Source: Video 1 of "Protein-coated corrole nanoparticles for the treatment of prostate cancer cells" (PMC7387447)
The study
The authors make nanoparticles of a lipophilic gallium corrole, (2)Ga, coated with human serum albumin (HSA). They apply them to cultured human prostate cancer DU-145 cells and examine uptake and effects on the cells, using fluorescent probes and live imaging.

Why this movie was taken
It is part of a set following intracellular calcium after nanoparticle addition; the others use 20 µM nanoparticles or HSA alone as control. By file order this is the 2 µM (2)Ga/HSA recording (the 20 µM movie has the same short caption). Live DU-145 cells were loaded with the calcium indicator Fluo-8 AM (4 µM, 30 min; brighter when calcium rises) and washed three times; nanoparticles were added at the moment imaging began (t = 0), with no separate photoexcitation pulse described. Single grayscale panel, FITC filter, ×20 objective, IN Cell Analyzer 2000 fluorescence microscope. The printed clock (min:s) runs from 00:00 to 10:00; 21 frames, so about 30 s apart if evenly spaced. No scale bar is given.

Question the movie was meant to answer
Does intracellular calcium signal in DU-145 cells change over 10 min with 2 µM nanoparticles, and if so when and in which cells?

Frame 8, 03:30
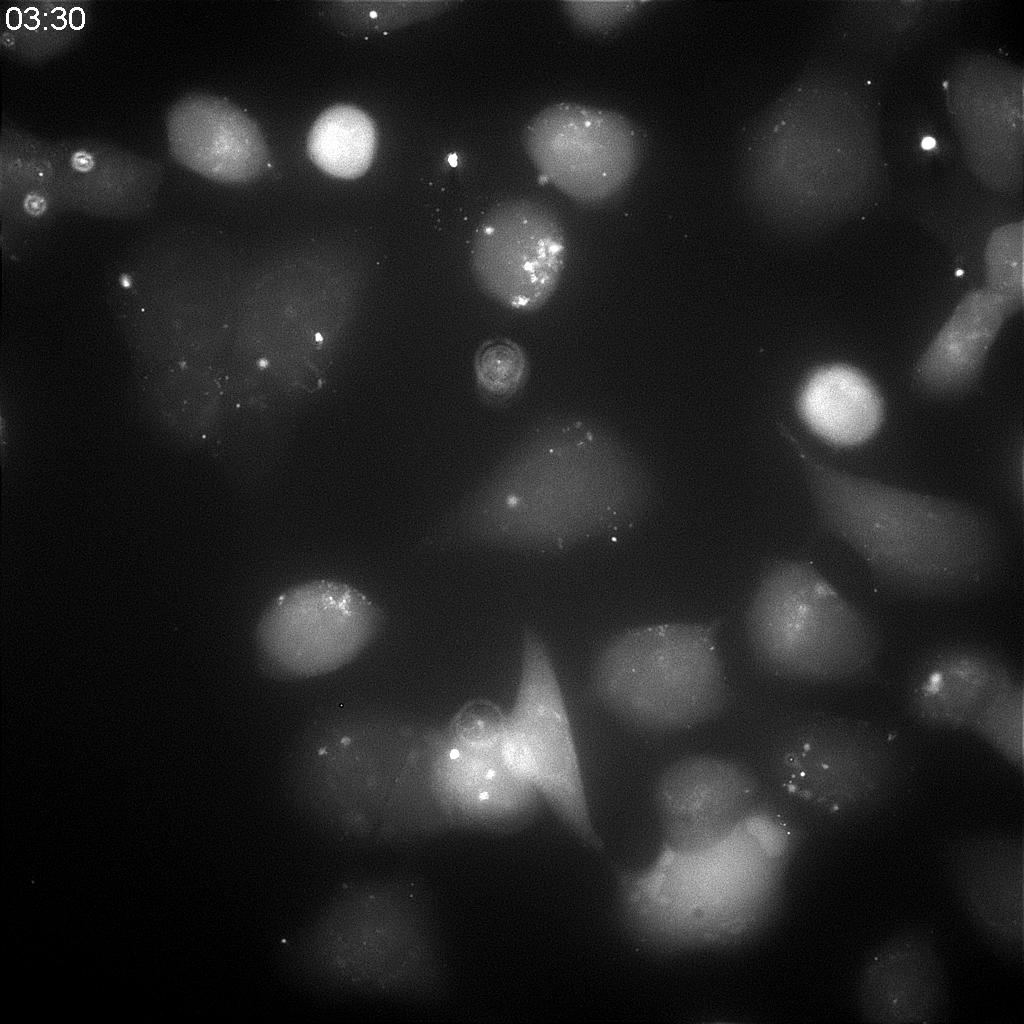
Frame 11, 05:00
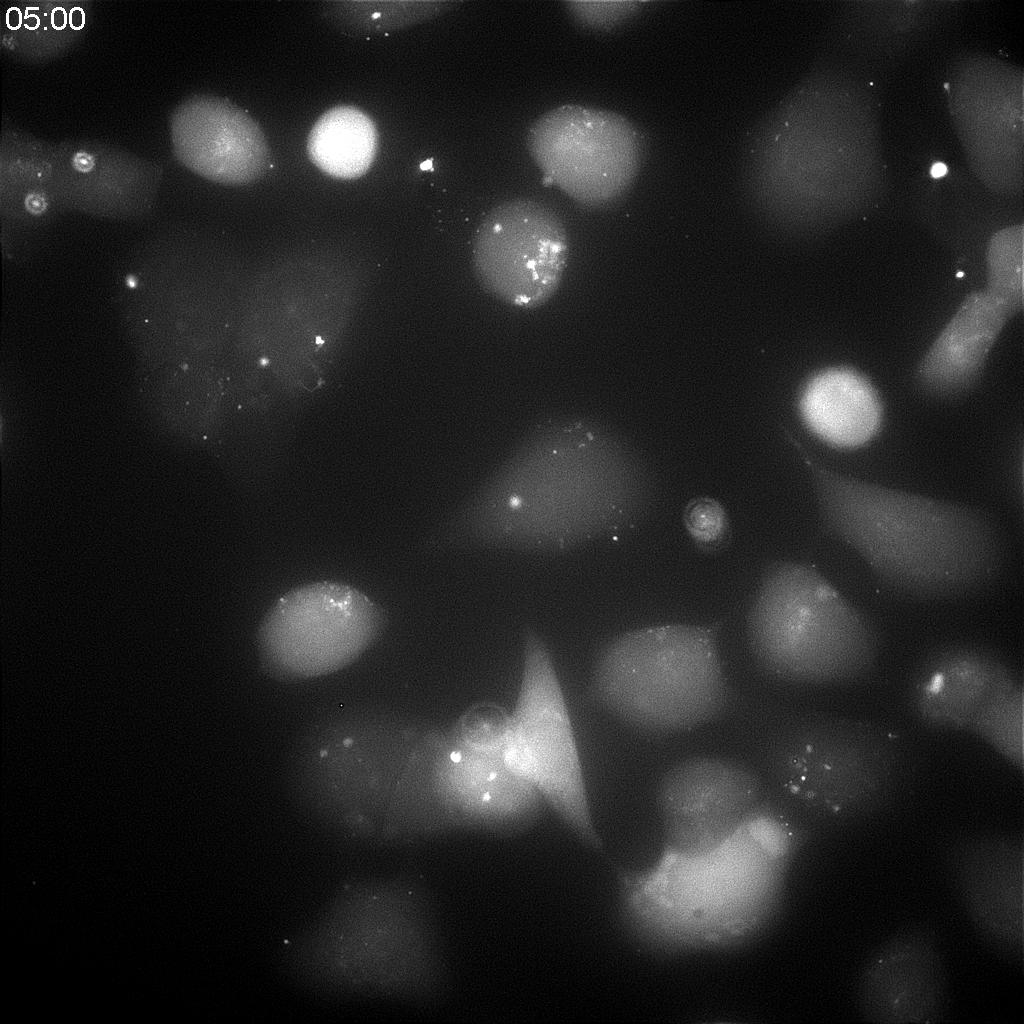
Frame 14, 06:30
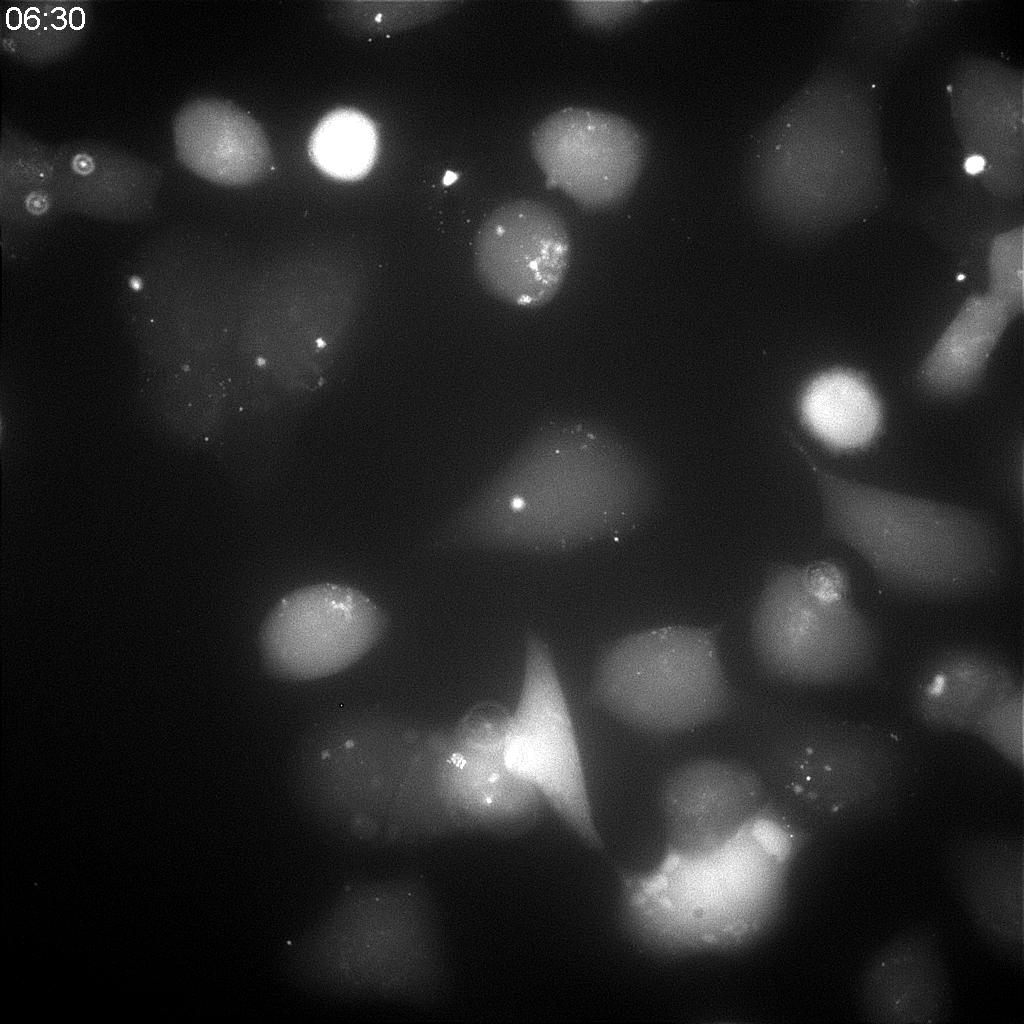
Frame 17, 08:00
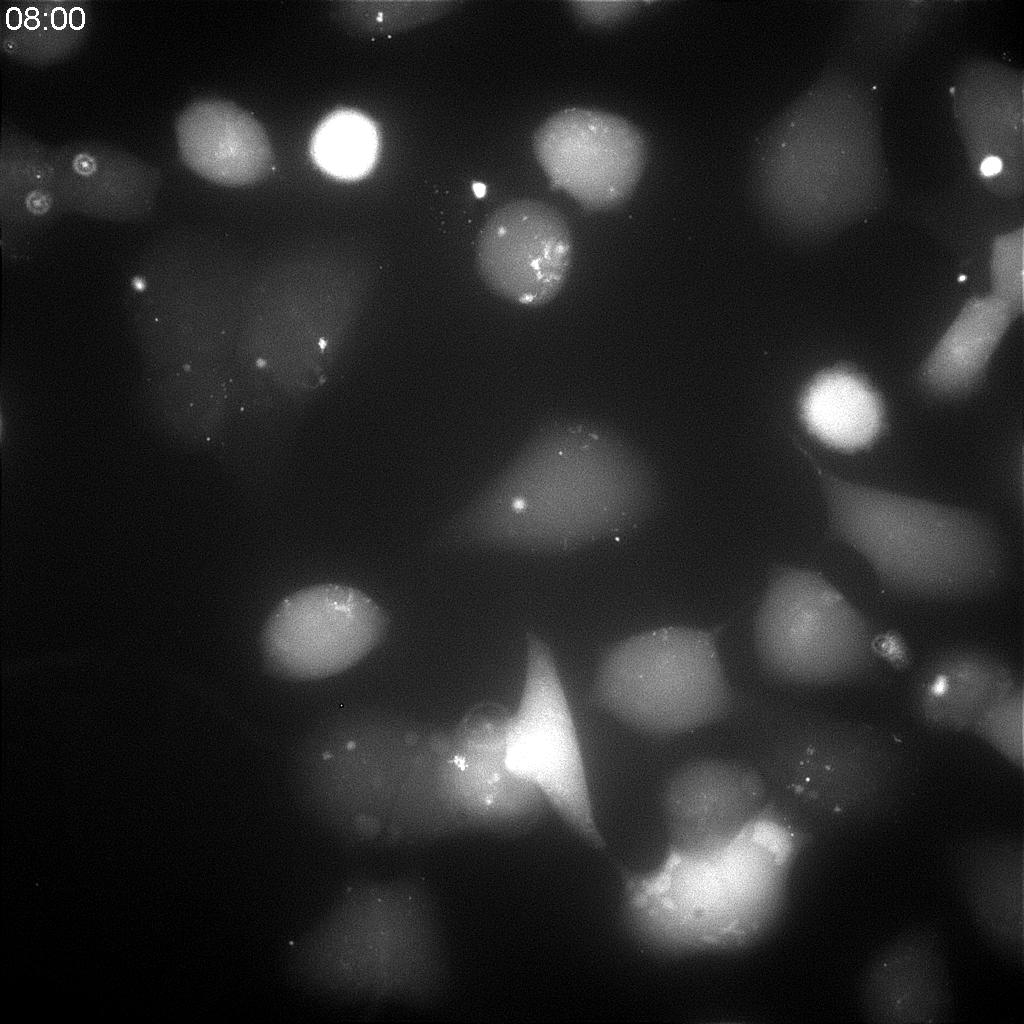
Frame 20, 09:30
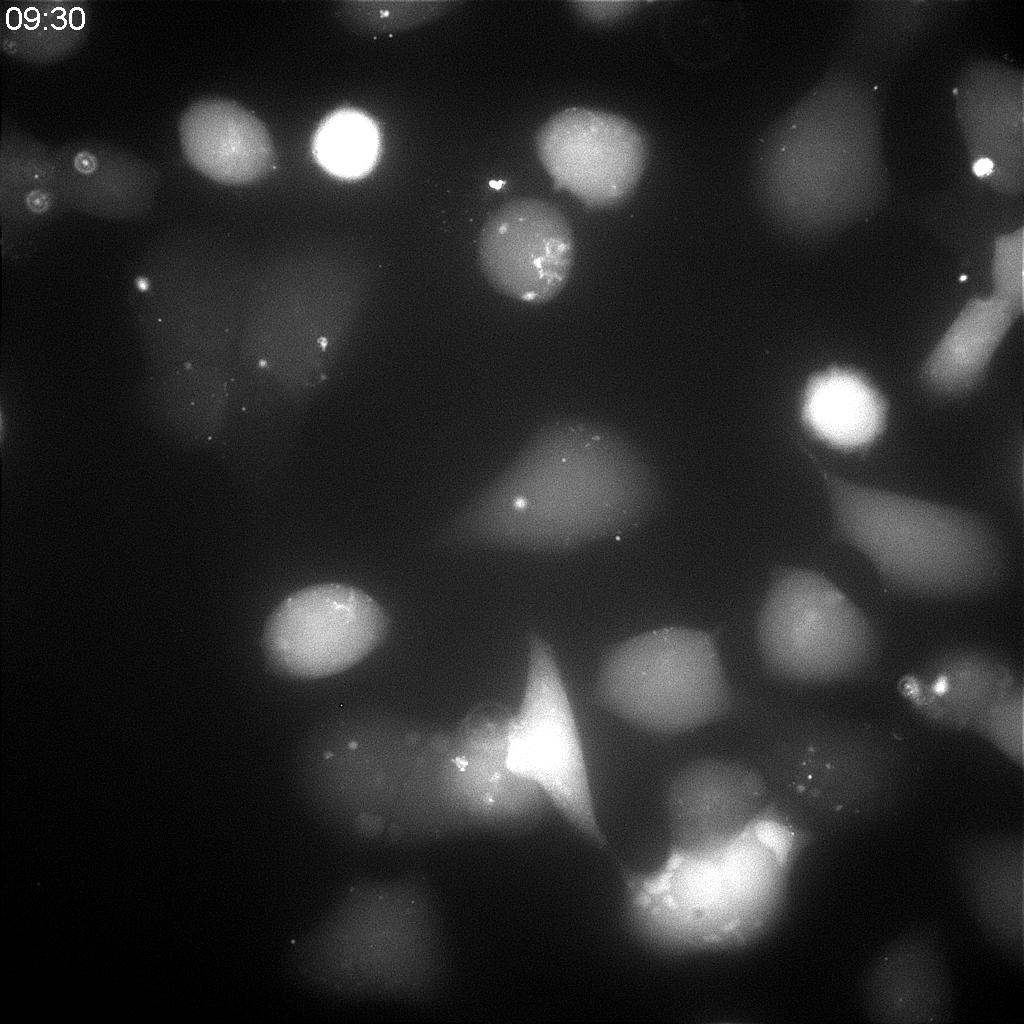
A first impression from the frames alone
Slow, unsynchronised Fluo-8 climb at the low dose, with early, late and non-responding cells. Seen: little change to 02:00, one to three cells brighten by 03:30-05:00, and most follow by 10:00 without a shared spike or wave. The widest faint pair stays flat and the spindle's partner dims, so a lamp change does not explain it. Known: cytosolic calcium rises when entry or store leak outpaces pumping. Inference: each cell crosses its own threshold for a gradual load, set by uptake, pump capacity or store content. The movie cannot exclude a non-calcium dye effect, or a small corrole contribution to the FITC channel.

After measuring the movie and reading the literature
Slow, uneven calcium-dye rise at low nanoparticle dose
In one field at the low nanoparticle dose, 14 of 23 prostate cancer cells slowly brighten with a calcium dye over ten minutes while 9 stay flat or fade, and the cells differ more clearly in how much they rise than in when they start.

In this one field, 14 of 23 cells brighten by at least 10% in the Fluo-8 channel over ten minutes of 2 uM gallium-corrole nanoparticles, 4 stay nearly flat and 5 fade. The median cell dips about 4% by 2-4 min and ends 18% up. Three cells lead (large, spindle, small round, 4-4.5 min); others pass +10% at 5.5-8 min or later. The compact cell, listed as a riser, reaches only 1.07, and the small round cell is clipped, although light just outside it also increases.

What cannot be said comes first. Without dye-free cells, calcium-free medium, a ratiometric dye or a baseline before addition, calcium is the likely but untested cause, and membrane leak an untested mechanism. There is no second 2 uM dark movie. One control also speaks against specificity: with 20 uM free-base particles, which the paper says change nothing, 11 of 29 cells rise and the group does not differ significantly from this movie (p=0.08).

The other controls support a real response. Albumin alone gives 0 of 30 risers and a median of 0.81; 2 uM free-base gives 0 of 11 and 0.89, against 11 of 19 here. Flat and dimming cells therefore look like ordinary loss of signal. At 20 uM gallium corrole nearly all cells jump within 2-3.5 min.

The idea that each cell crosses its own threshold is weak. One time course scaled to each cell holds 91% of the variance, and individual onsets fit only modestly better than a shared one near 4.75 min (p=0.008; p=0.02 without the large cell). Differences in amplitude are the safer statement.

The paper already plots the mean dip and climb (Fig. 4D) and calls it minor. It does not, in the passages read, discuss differences between cells. Fig. S3A shows the same field under light: several dark-flat cells, including the spindle partner and the right half of the wide pair, then brighten strongly, so they carry working dye. Its first panel resembles the end of the dark movie, suggesting earlier dark exposure; this is by eye, as Video S1 could not be opened.

The nearest work opened shows single-cell death onsets shifting later and spreading at lower nanoparticle dose. What remains new is a per-cell calcium-dye breakdown in one field: real, largely ordinary, with its mean already published. Many 2 uM fields with a prior baseline, a ratiometric dye and corrole uptake measured per cell would decide between amplitude and threshold.

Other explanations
1. Each cell crosses its own threshold, giving distinct onsets (about 15%). For: 3 of 23 cells lead; individual breaks fit slightly better (p=0.008). Against: larger amplitude alone reaches +10% sooner; most break intervals overlap; 91% of variance in one component.
2. Non-specific slow rise from imaging, handling or medium addition (about 15%). For: 11 of 29 cells at 20 uM free-base, a compound the paper says is hardly taken up. Against: 0 of 30 and 0 of 11 in the other controls.
3. Non-calcium dye change, e.g. dye leaving puncta (about 6%). For: puncta contrast falls to 0.80. Against: it falls further in all 3 controls (0.42, 0.52, 0.62), a check. Membrane leak of dye is not tested.
4. Corrole emission in the FITC channel (about 3%). For: no dye-free control. Against: neighbours diverge and background barely changes.
5. Lamp, focus or display change (about 1%). Against: opposite-direction changes in neighbours.

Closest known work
PMC7387447 (source, opened): same movie, mean curve; no per-cell account found.
PMC5003484 (opened), nearest: single cells under amino-polystyrene nanoparticles; death-marker onset times shift later and broaden as dose falls. Same: dose-dependent lag and spread. Differs: annexin/PI over hours, not calcium.
PMC3618425 (opened): membrane-disrupting peptide raises calcium in breast cancer cells; flow cytometry, no single-cell time courses.
PMC6345847 (abstract only): single-cell event times under nanoparticles. PMC6215193 (abstract only): review of calcium entry and repair after pore-forming toxins.
Left as new: only the per-cell calcium-dye breakdown for this nanoparticle, in one field. Six searches; absence from print is not established.

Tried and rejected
Frame 1 as baseline (80 px jump). The small round cell's raw trace (clipped). Puncta loss as source of the rise (controls lose more). Brightness-dependent response: rho 0.45, p=0.05, confounded by clipping, black offset and dye load. The 20 uM end ratios are capped by saturation and not used as amplitudes. Bleach-corrected half-times assume one 2%/min loss; they would also give the wide pair an excess of 0.12-0.16, i.e. possibly weak responders, but the assumption is untested. My first draft listed the lower-left faint cell as flat in the dark; it rises to 1.22, so I removed it. Video S1 could not be opened. A check listed a folder other7 that I had not opened; I did not use it.

